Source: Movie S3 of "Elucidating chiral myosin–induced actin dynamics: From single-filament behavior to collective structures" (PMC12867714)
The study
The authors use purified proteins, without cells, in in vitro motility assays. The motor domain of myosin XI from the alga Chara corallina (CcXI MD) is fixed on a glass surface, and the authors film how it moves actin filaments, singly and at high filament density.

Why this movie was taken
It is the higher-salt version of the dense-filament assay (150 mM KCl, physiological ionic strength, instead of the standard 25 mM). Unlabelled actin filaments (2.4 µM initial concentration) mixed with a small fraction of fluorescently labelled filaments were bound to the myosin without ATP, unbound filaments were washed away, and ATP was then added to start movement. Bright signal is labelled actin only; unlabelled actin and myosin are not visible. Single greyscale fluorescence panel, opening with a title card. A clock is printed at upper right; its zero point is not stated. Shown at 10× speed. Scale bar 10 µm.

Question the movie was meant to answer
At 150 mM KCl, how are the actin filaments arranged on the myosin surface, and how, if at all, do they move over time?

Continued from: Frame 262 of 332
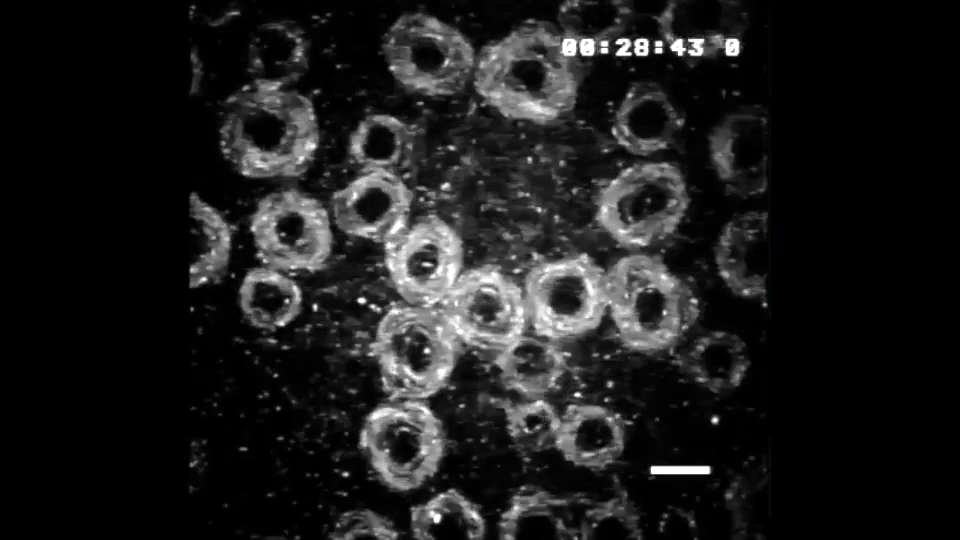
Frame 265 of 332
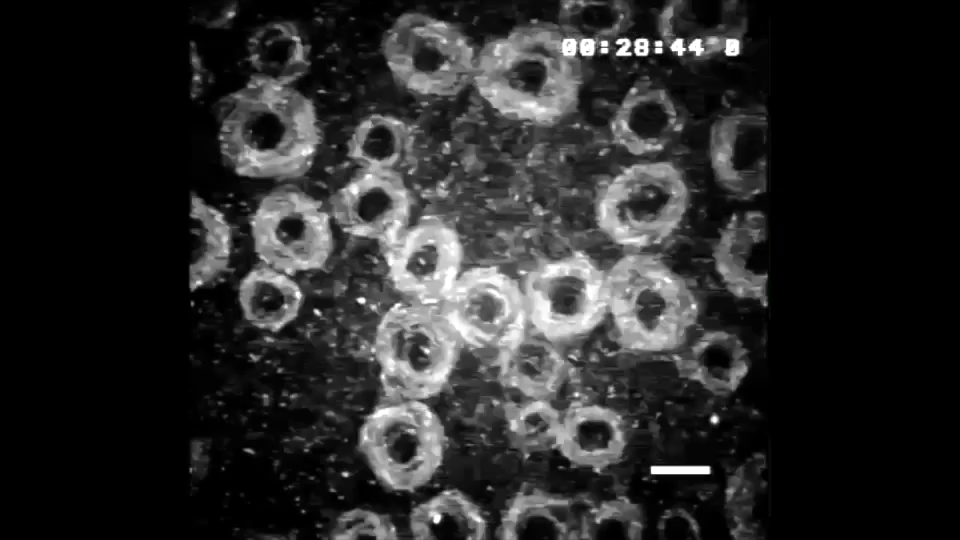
The motors keep the actin circulating clockwise along the same closed paths. Over 1 s it advances about 0.9 µm, and no ring forms, breaks, merges or moves. The whole field brightens, dims and brightens again, including areas between rings, so this is not actin binding or leaving.

The oval ring above the cluster's right end keeps a thin inner arc along the lower edge of its actin-poor centre. If that arc is moving filaments, a few are bending more tightly than the main band, so stiffness probably makes inner tracks sparse rather than setting a sharp limit, as I had guessed. Stuck actin could look the same.

The streak in the cluster ring's centre has faded to faint texture, which weakens the idea of actin held firmly there, though smoothing may hide it.

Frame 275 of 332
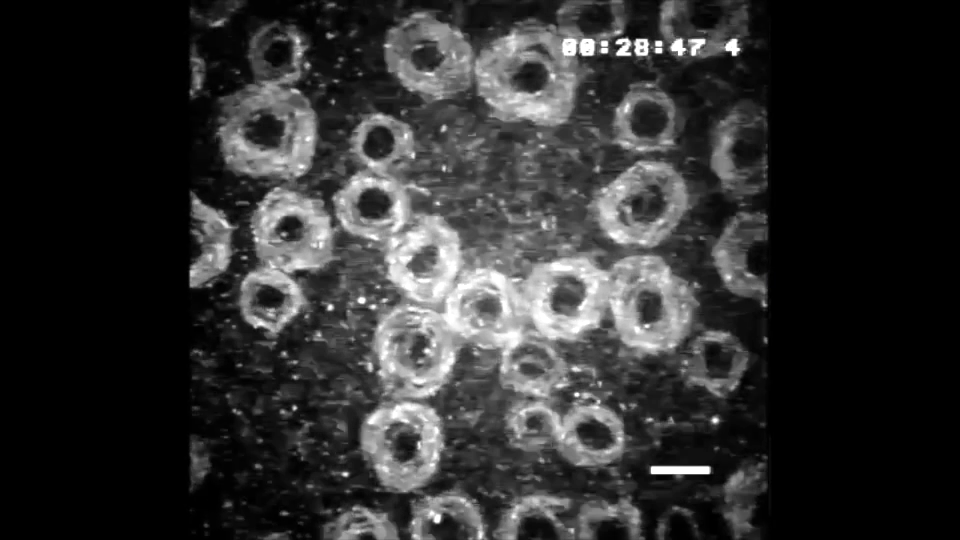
The motors carry the actin about 3 µm clockwise over 3.4 s, roughly a tenth of a lap of a mid-sized ring, while actin gathers at one crowded contact. A compact bright patch sits on the lower flank of the middle cluster ring, where it meets the thin ring below, and stays there for most of the interval although the streams on either side keep moving. Clockwise turning brings actin down the middle ring's flank and up the thin ring's, so opposed streams meet at this spot. They probably slow and pile up there, or arriving filaments keep refilling it, though stacked band edges would also look bright. Neither ring loses its dark centre or fuses.

The teardrop-shaped ring near the upper right becomes rounder and its band gains labelled actin. Its point may have been filaments straying outward that rejoined the band, so outlines flex even though the paths stay put.

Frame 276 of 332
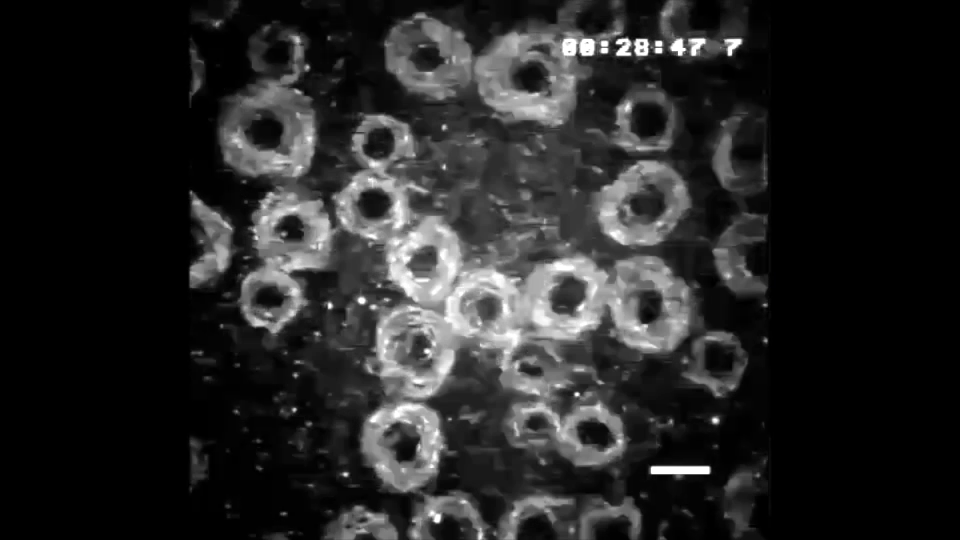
The motors move the actin about 0.3 µm clockwise in this 0.3 s, with no ring gained, lost, merged or moved. So small a step lets individual bright features be matched, and they agree with the clockwise turning.

In the large ring at the cluster's right end, one bright spot on the lower inner edge shows what a single frame hides. It looks still between these two frames, but over the preceding 4 s it crept about 4 µm clockwise around the inner edge, so it is a labelled filament or small bundle travelling with the ring on an inner track, not actin held by a dead motor. The crowded contact above the thin ring still holds a narrow bright streak, consistent with refilling or a jam. The apparent thinning of that ring and of those near the edges coincides with image smoothing, so it is not evidence of filament loss.

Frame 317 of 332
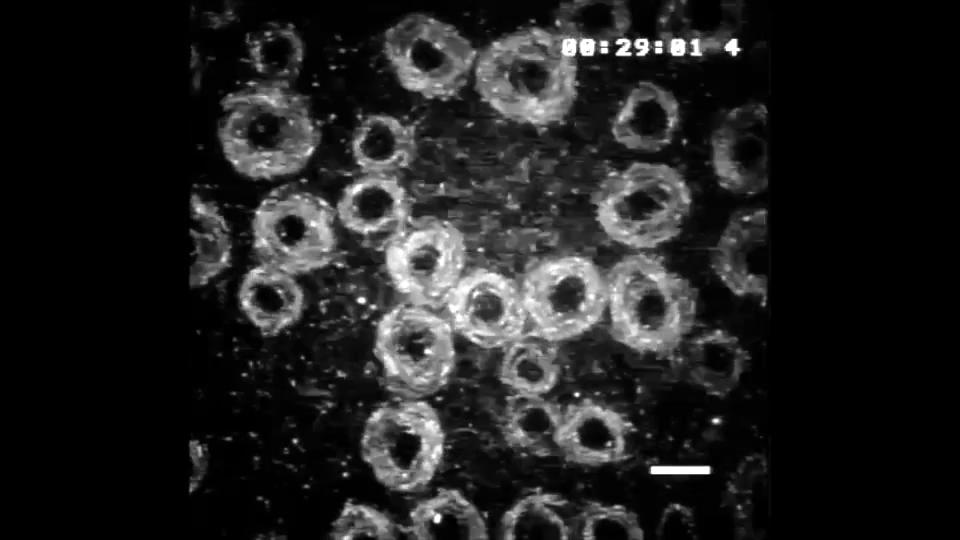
The motors keep almost every actin ring turning clockwise on its path for another 14 s, but a little more slowly: actin now advances at about 0.8 µm/s rather than about 1 µm/s at the start, some 11 µm or over a third of a lap of a mid-sized ring. All rings slow together, so a shared cause is likely, perhaps falling ATP or light damage; the movie does not report which.

The smaller rings are also gaining and losing filaments. The thin ring below the cluster, patchy and flattened at first, becomes a rounder, more continuous band around a small dark centre within a few seconds and stays that way, its signal over the surroundings rising by about a third. It was probably resupplied near the crowded contact above, where the bright streak soon disappears. The small ring near the right edge loses roughly a quarter of its signal. Sparse rings therefore seem to depend on a balance of capture and escape.

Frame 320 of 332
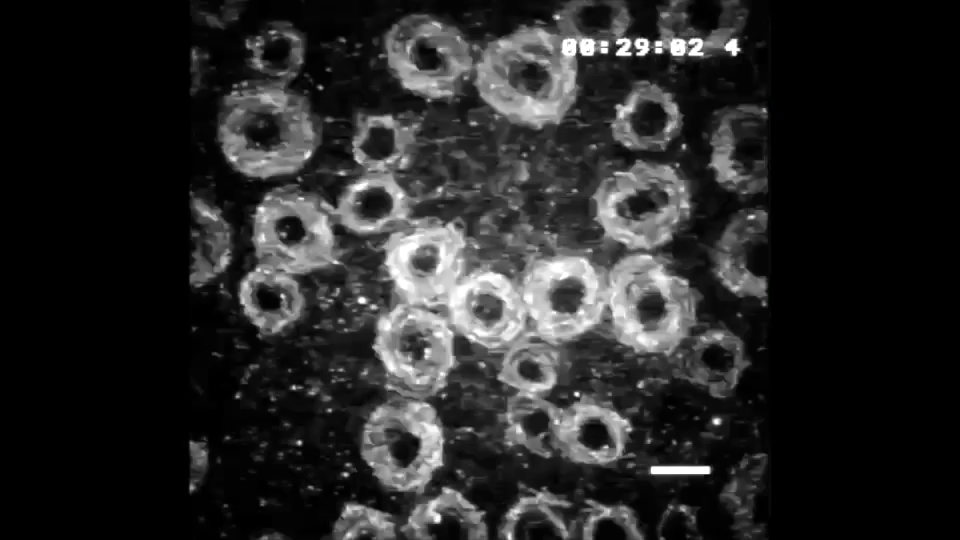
The motors keep the actin circulating clockwise on the same closed paths: over 1 s it advances about 0.8 µm, and no ring forms, breaks, merges or moves. The small ring near the right edge, which I described as losing filaments, still has a complete band around a dark centre, so its dimming was a partial loss. As with the thin ring below the cluster, a closed path seems able to persist with little labelled actin, perhaps because unlabelled filaments also occupy it.

The field-wide rise and fall in brightness includes the areas between rings, so it does not report binding or release. A few isolated bright spots between rings, and the one at the edge of the lower left cluster ring's centre, stay fixed, as actin on inactive motors would, which also shows that the turning is not drift of the surface.

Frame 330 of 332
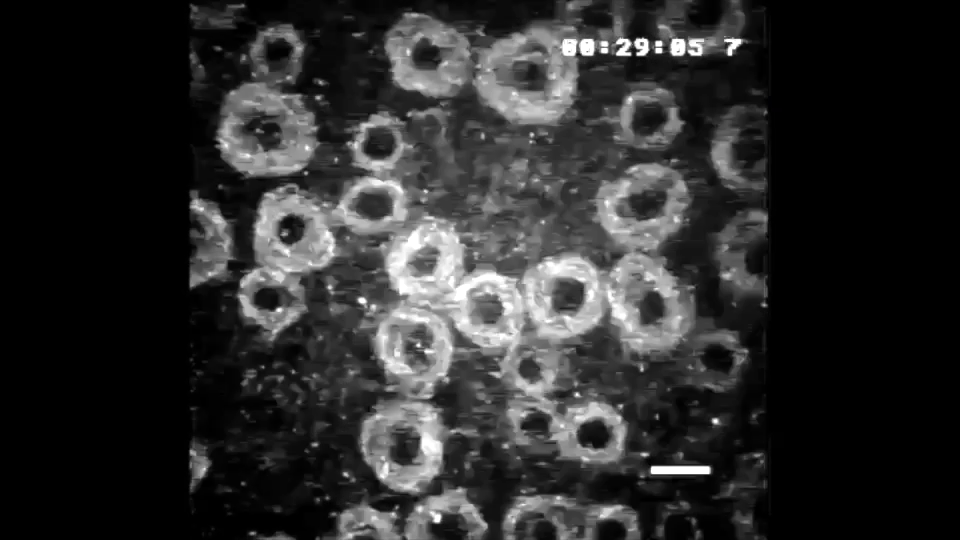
The motors still hold every actin ring on its own path: over 3.3 s the actin advances about 2.6 µm clockwise, and no ring forms, breaks, merges or moves. One local change stands out. In the ring below the cluster's lower left member, a clump of labelled actin on the right flank brightens and moves down that flank, clockwise with the rest of the band. It covers about 27° in this time, close to 0.7 µm/s, so it is a dense patch of filaments carried by the stream, not a jam. Its travel shows that labelled filaments can bunch within a ring without contact with a neighbour.

The final brightening also affects the areas between rings, so it is not actin binding.

Over roughly 50 s, the movie shows that actin at 150 mM KCl stays in stable rings that all turn clockwise, slowly enough that a mid-sized ring completes only about one and a half laps.

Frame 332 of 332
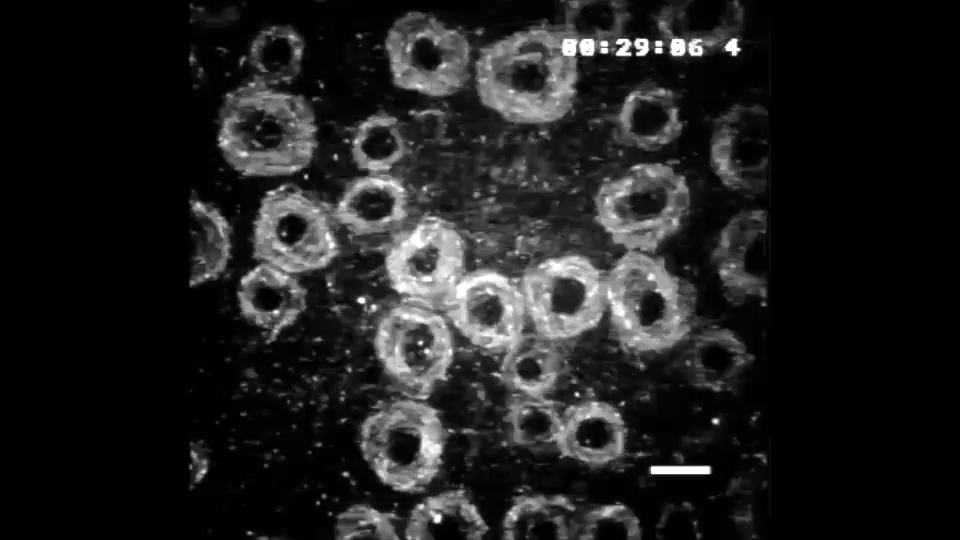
The motors keep the actin circulating clockwise in the same closed paths to the end: over this last 0.7 s it advances about half a micrometre, and no ring forms, breaks, merges or moves.

In the ring below the cluster's lower left member, the bright clump is still on the right flank because it has moved only a few degrees further along it. It has kept travelling with the band since it appeared, so it needs no slowed motors or refilling to explain it.

The areas between rings dim together, as illumination or gain would cause, so this is not actin release. The small spots in the lower left cluster ring's centre remain; the steady one is probably stuck actin. The movie ends with both ring stability and clockwise turning well supported.

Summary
*Chara* myosin XI motor domains fixed to glass bind actin and swing it forward, and ATP then releases them for another stroke. Because the motors cannot move, the filaments glide. From the first actin view (28:15.7) to the end (29:06.4), the actin occupied twenty whole rings and others cut by the edge, mostly 9 to 17 µm across, with actin-poor centres. The rings kept their positions while labelled actin travelled clockwise around every one at about 1 µm/s, so a mid-sized ring completed about one and a half laps. The rings were already present, so their formation was not seen.

Touching rings did not fuse, although streams met at contacts and one strand appeared to slide from one ring into another. An open arc also moved clockwise before it broke up. Evidently enough motors held actin at 150 mM KCl, despite weakened electrostatic attraction, to keep the rings turning.

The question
The movie answers it. At 150 mM KCl much of the labelled actin lies in separate, stationary rings that all rotate clockwise as displayed, agreeing with the caption. Features can be followed from frame to frame, and rings of different size give the same linear speed, so frame spacing does not create the result. About a tenth of the moving texture goes counterclockwise, as the caption of companion Movie S11 reports for single filaments. Most speckles between rings also move, at about 1 µm/s, and a few stay stuck. Rotation slowed from about 1.05 to 0.86 µm/s, for an unknown reason. In the companion 25 mM KCl movie, rings turn the same way at about 3.7 µm/s without slowing. Higher salt therefore probably lowers speed three- to fourfold while leaving handedness unchanged, though these are single fields, perhaps at different temperatures or ages.

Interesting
1. Same-handed rings meet head-on at contacts (frames 188–332). In the central cluster the streams visibly converge, and label stays at one contact for about 4 s (frames 266–278). Opposed flow may prevent fusion; the convergence is clear, the cause a guess. Sparse labels would show whether filaments turn back, stall or cross.

2. Ring centres are similarly sized, mostly 4 to 7 µm across, while outer diameters vary more. Actin stiffness and a sideways motor force may set the tightest common turn. I am confident of the pattern, less so of the cause. Measuring the curvature of isolated filaments at both salts would test it.

3. Labelled clumps keep together for much of a lap, so filaments stay on their tracks and exchange slowly, yet sparse rings can gain or lose actin: the thin ring below the cluster regained about a third of its signal between frames 276 and 317. Unlabelled actin is hidden; photobleaching part of one ring would measure exchange.

